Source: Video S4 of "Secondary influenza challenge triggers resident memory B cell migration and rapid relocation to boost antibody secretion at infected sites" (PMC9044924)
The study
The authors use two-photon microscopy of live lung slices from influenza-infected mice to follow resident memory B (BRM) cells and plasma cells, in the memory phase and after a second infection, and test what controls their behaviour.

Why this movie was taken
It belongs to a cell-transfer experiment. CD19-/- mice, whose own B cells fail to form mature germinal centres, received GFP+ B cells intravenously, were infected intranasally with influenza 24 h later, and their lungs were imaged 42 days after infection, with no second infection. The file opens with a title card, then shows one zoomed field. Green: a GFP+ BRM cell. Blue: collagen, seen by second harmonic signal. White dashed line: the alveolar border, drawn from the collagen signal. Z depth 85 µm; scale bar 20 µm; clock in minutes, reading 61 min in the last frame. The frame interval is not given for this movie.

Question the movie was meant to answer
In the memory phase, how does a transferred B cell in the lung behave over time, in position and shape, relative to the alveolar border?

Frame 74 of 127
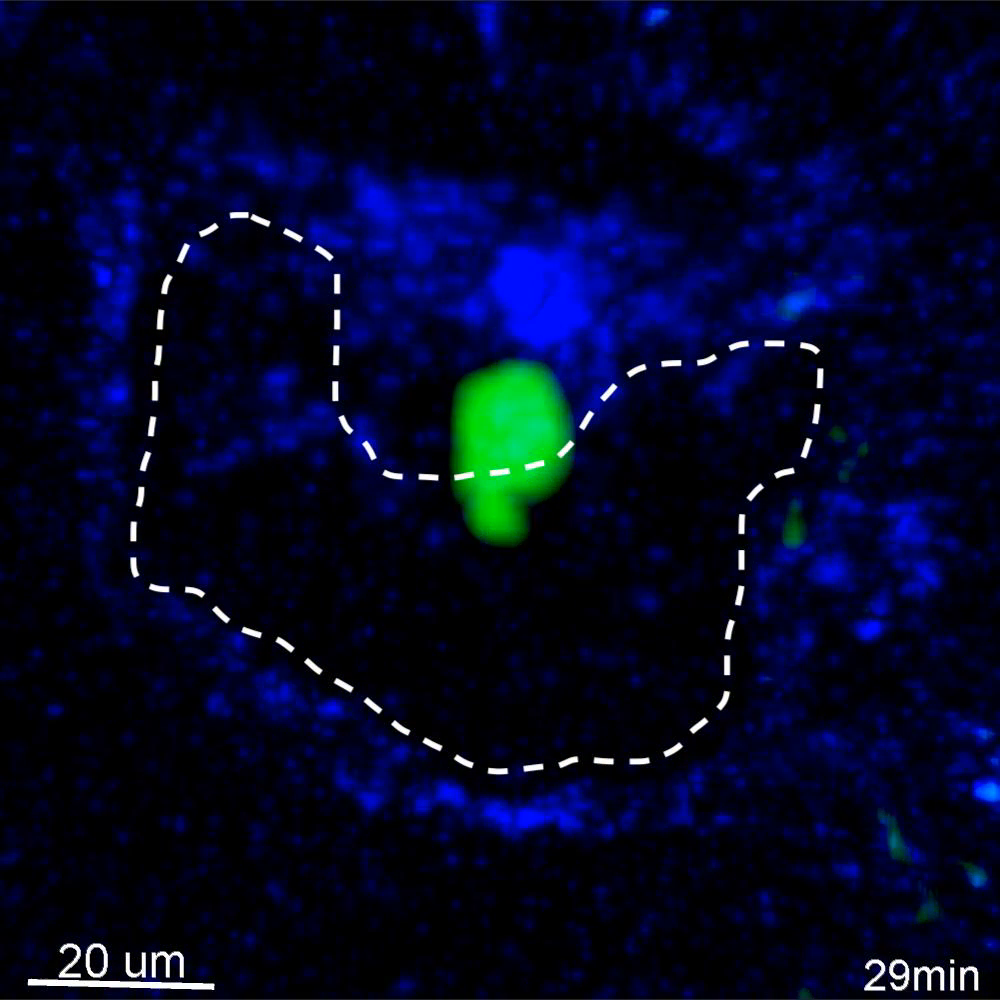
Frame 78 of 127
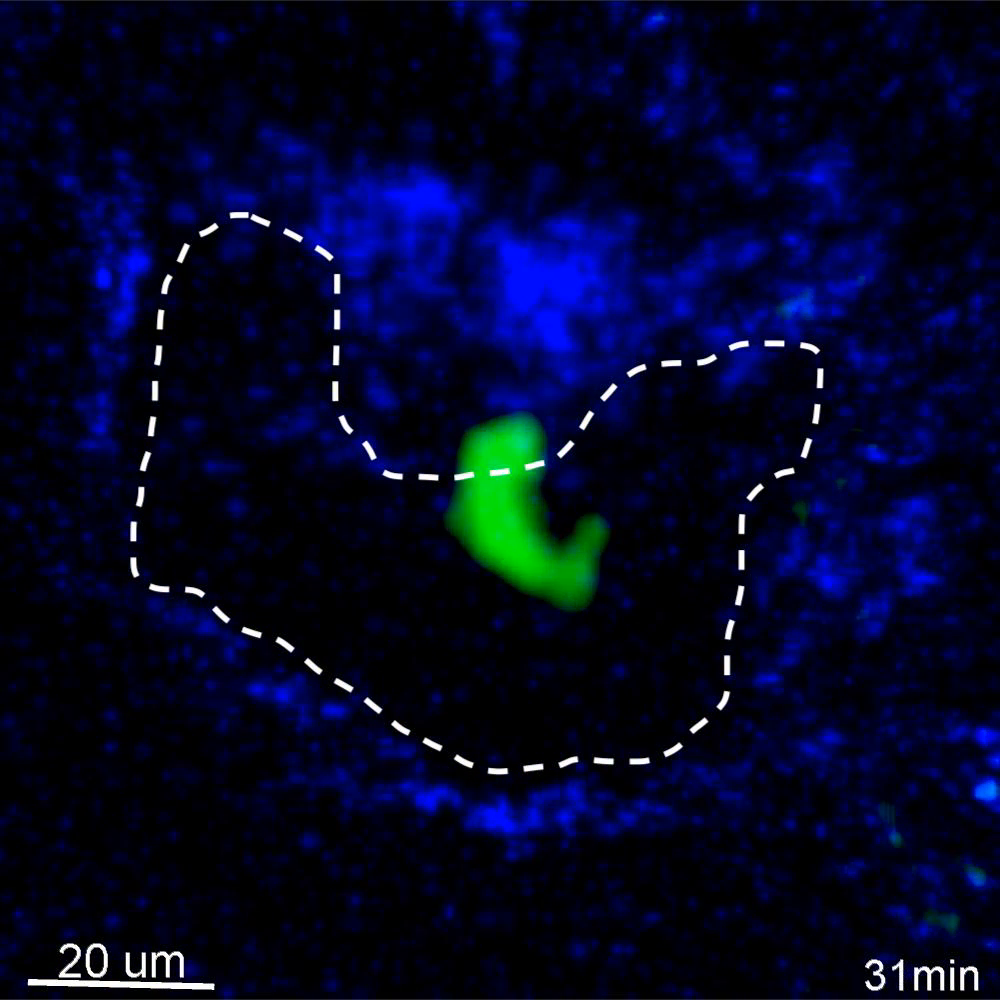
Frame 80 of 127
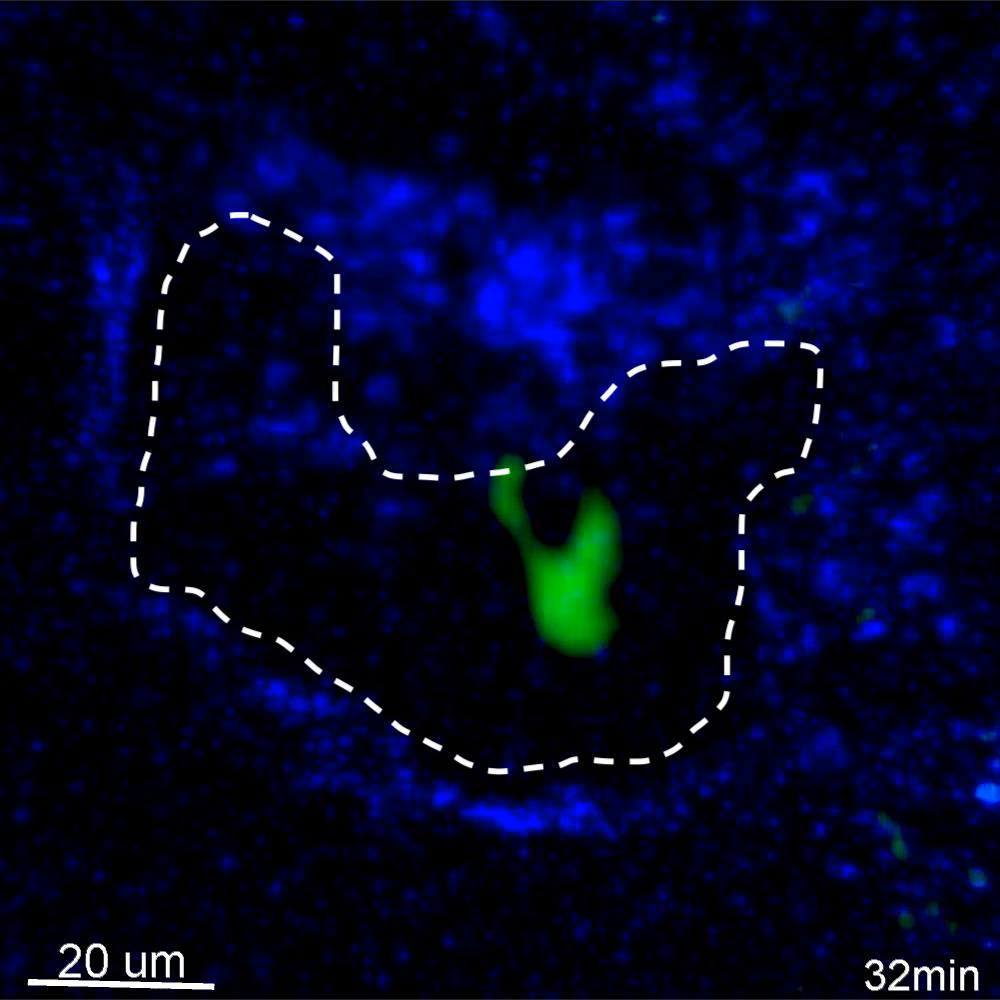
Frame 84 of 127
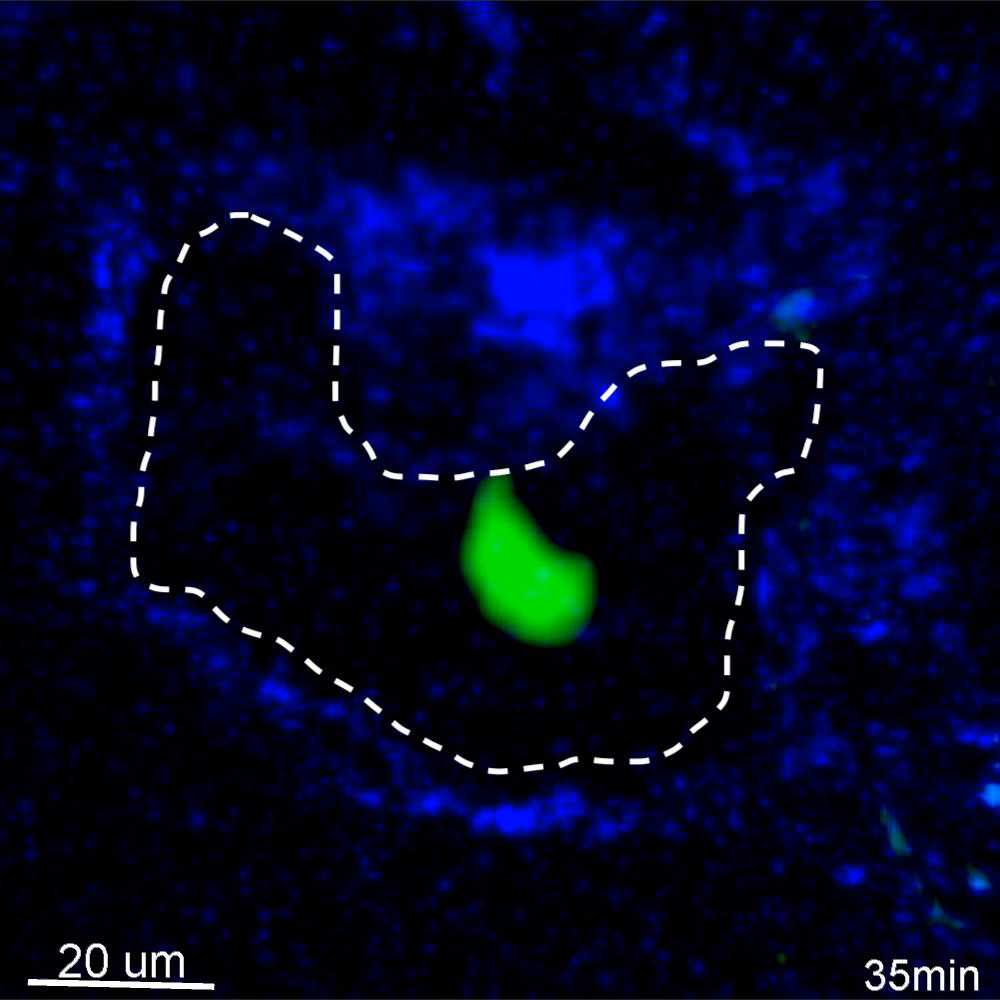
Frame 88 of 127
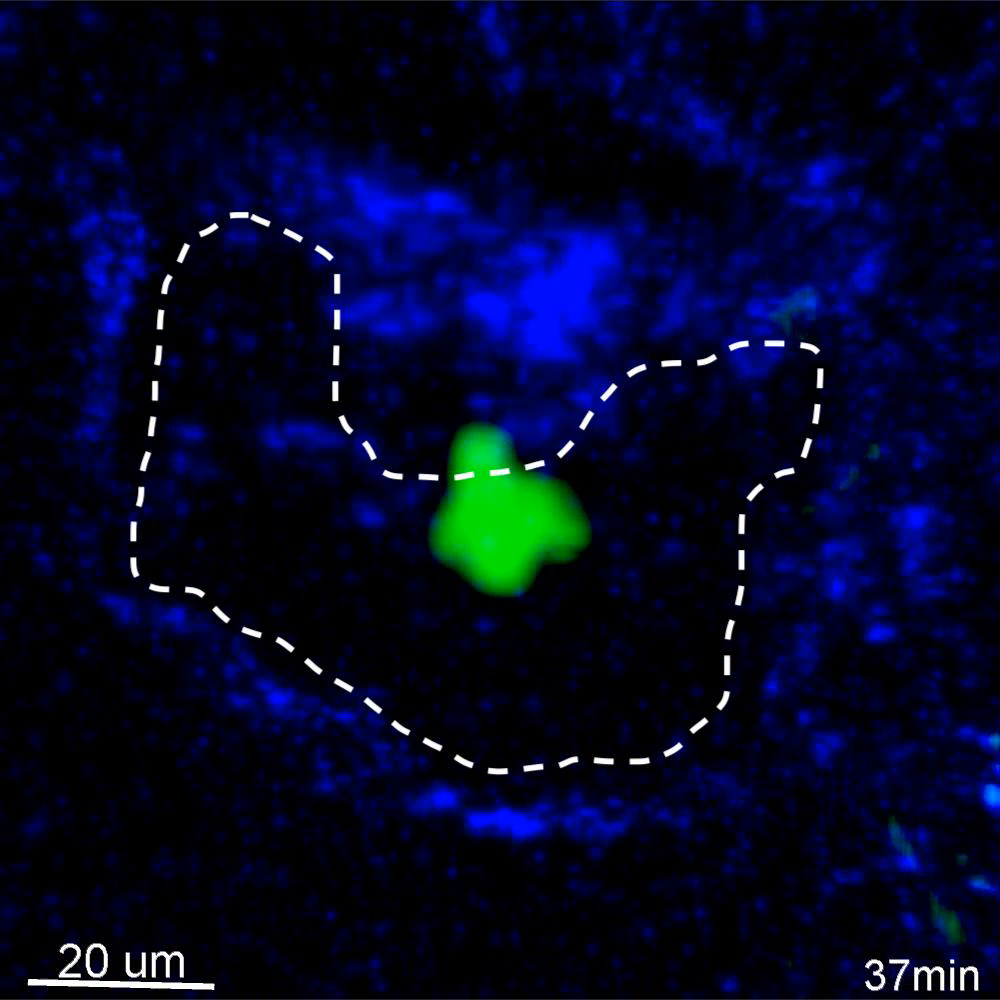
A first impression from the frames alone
The return spike points to the place where the tail let go. Seen: the thin tail touches the border at 32 min (frame 80), the whole visible outline is past the line at 33 min, and at 34 min (frame 83) a needle-thin spike aims back to within about 1-2 µm of the old tail tip by my estimate. It thickens into the arm the cell follows back (frames 84, 88). Known: migrating cells can leave membrane tethers or retraction fibres at adhesions. Inference: a tether too thin to detect may have kept the cell linked and set its return route, so the tail did not fully release. A new actin protrusion toward a fixed cue is the main alternative.

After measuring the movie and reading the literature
Lung memory B cell returns near exit point
Once in an hour of film, one memory B cell in a lung slice pulled its tail off an air-sac border and about a minute later sent a thin spike back to within about 3 micrometres of the same spot, but the film cannot show whether a hidden thread joined the two.

What cannot be tested comes first: whether a continuous thread linked this cell to the wall. That needs membrane label or unclipped stacks. All that follows rests on one event in one cell.

A resting memory B cell in a lung slice spends an hour leaning in and out of the space drawn as an alveolus. Around 32 min it makes its deepest excursion. In frame 80 a tail about 3 um wide still reaches the border at x about 508, y about 453-456. About 37 s later the visible cell ends about 4.3 um short of the line. A point appears at x=505 in frame 82, and by frame 83 it is a spike about 0.9 um wide that runs up to the line at x=504. The overlay hides its end, so it lies 0.4 um sideways and roughly 1-3 um along the axis from the old tip. It thickens and the body follows it across the line by frames 87-88. Collagen moved under 1 px from frame 79 to 84 and no frames repeat. The observation holds.

The tether reading is undecided. The display is clipped and the cell saturated. Blobs separate from the cell in frames 122, 124 and 125, one with a visible stalk a frame earlier, so thin links may drop out of view. Cell signal halves at frame 80, so loss in depth is possible.

I lean to ordinary re-extension (60%). The visible spike grows outward from the body, though a filling thread could look the same. The cell covers this site in 66 of 74 frames in which it straddles the line, and its topmost point lies within 2 um of it in 41 of 99 frames. The arm then moves about 2 um away from the old tip. Of 4 retract-and-return events, the other 3 came back 2.7-8.2 um from the retracted edge, so returning to the tail tip is not a rule. Against my reading, only 9 of 99 frames have the topmost point within 0.5 um of the site, so the 0.4 um match is uncommon, and the crossing region is wide. A guiding tether keeps 20%.

The paper reports alveolar surveillance and wall probing; Figs 2, 5 and S4 and the graphical abstract do not show this event. Daughter cells respreading along retraction fibres and epithelial cells returning to footprints are the nearest known mechanisms. Left as new is one described instance in a lymphocyte: a modest lead. Unclipped stacks of frames 80-83 would be the first check.

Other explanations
1. Sub-threshold tether or retraction fibre guided the return: about 20%. For: the 0.4 um match, needle shape first, prompt return; and an empty gap proves little, since blobs of 376, 122 and 211 px are separated from the cell at threshold 20 in frames 122, 124 and 125, the first with a visible stalk one frame earlier. Against: no link signal above the fringe in frame 81, visible growth outward, arm drifting off the tip, 3 of 4 returns not at the retracted edge. Untested: continuity.
2. Link left the imaged depth or was cut by the display, so no true release: about 10%. For: green halves at frames 79-80 and the cell dims in frames 118-125. Against: body brightness partly recovers by frame 81 while the tail is absent.
3. Adhesive footprint attracts the cell back, as in PMC8257581: about 8%. Not separable with one event; 3 of 4 looser returns do not favour it.
4. Drift, splice or compression artefact: under 2%.

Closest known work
Nearest behaviour: PMC9044924 (source, opened): local probing of alveolar walls; no tail or spike analysis in the passages read. 
Nearest mechanism: PMC7614879 (opened, passages): retraction fibres stay anchored and guide respreading of daughter cells. Differs: mitotic epithelial cells, fibres seen directly.
PMC8257581 (opened, passages): MDCK cells on micropatterns leave footprints that polarise them toward visited areas. Differs: deposited footprint, epithelial cells on patterned substrates.
PMC11044945 (opened, keyword passages): follow-up on lung BRM cells; passages found do not describe tails or spikes.
PMC9786993 (abstract only): migrating cells leave retraction fibres. PMC9715433 (abstract only): hot spots where T and B cells cross lymph-node vessel walls.
Left as new: only the description of one close return by a lymphocyte in lung tissue. No matching report in searches 15-17, 23-27, 35, which cover titles and abstracts only.

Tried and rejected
Automatic spike detector on S4 and S2: picked up collagen bleed and dashed-line remnants, discarded. Colour-threshold segmentation breaks where the line overlaps the cell, so intensities and tips were redone off the line. Kymograph not produced (plot error). Gain stretch of frame 81 shows no thread, which is not proof of a gap. The first chance estimate lacked drift correction; the corrected one gives 41, 16 and 9 of 99 frames within 2, 1 and 0.5 um. Drift and splicing checked and rejected as the cause.

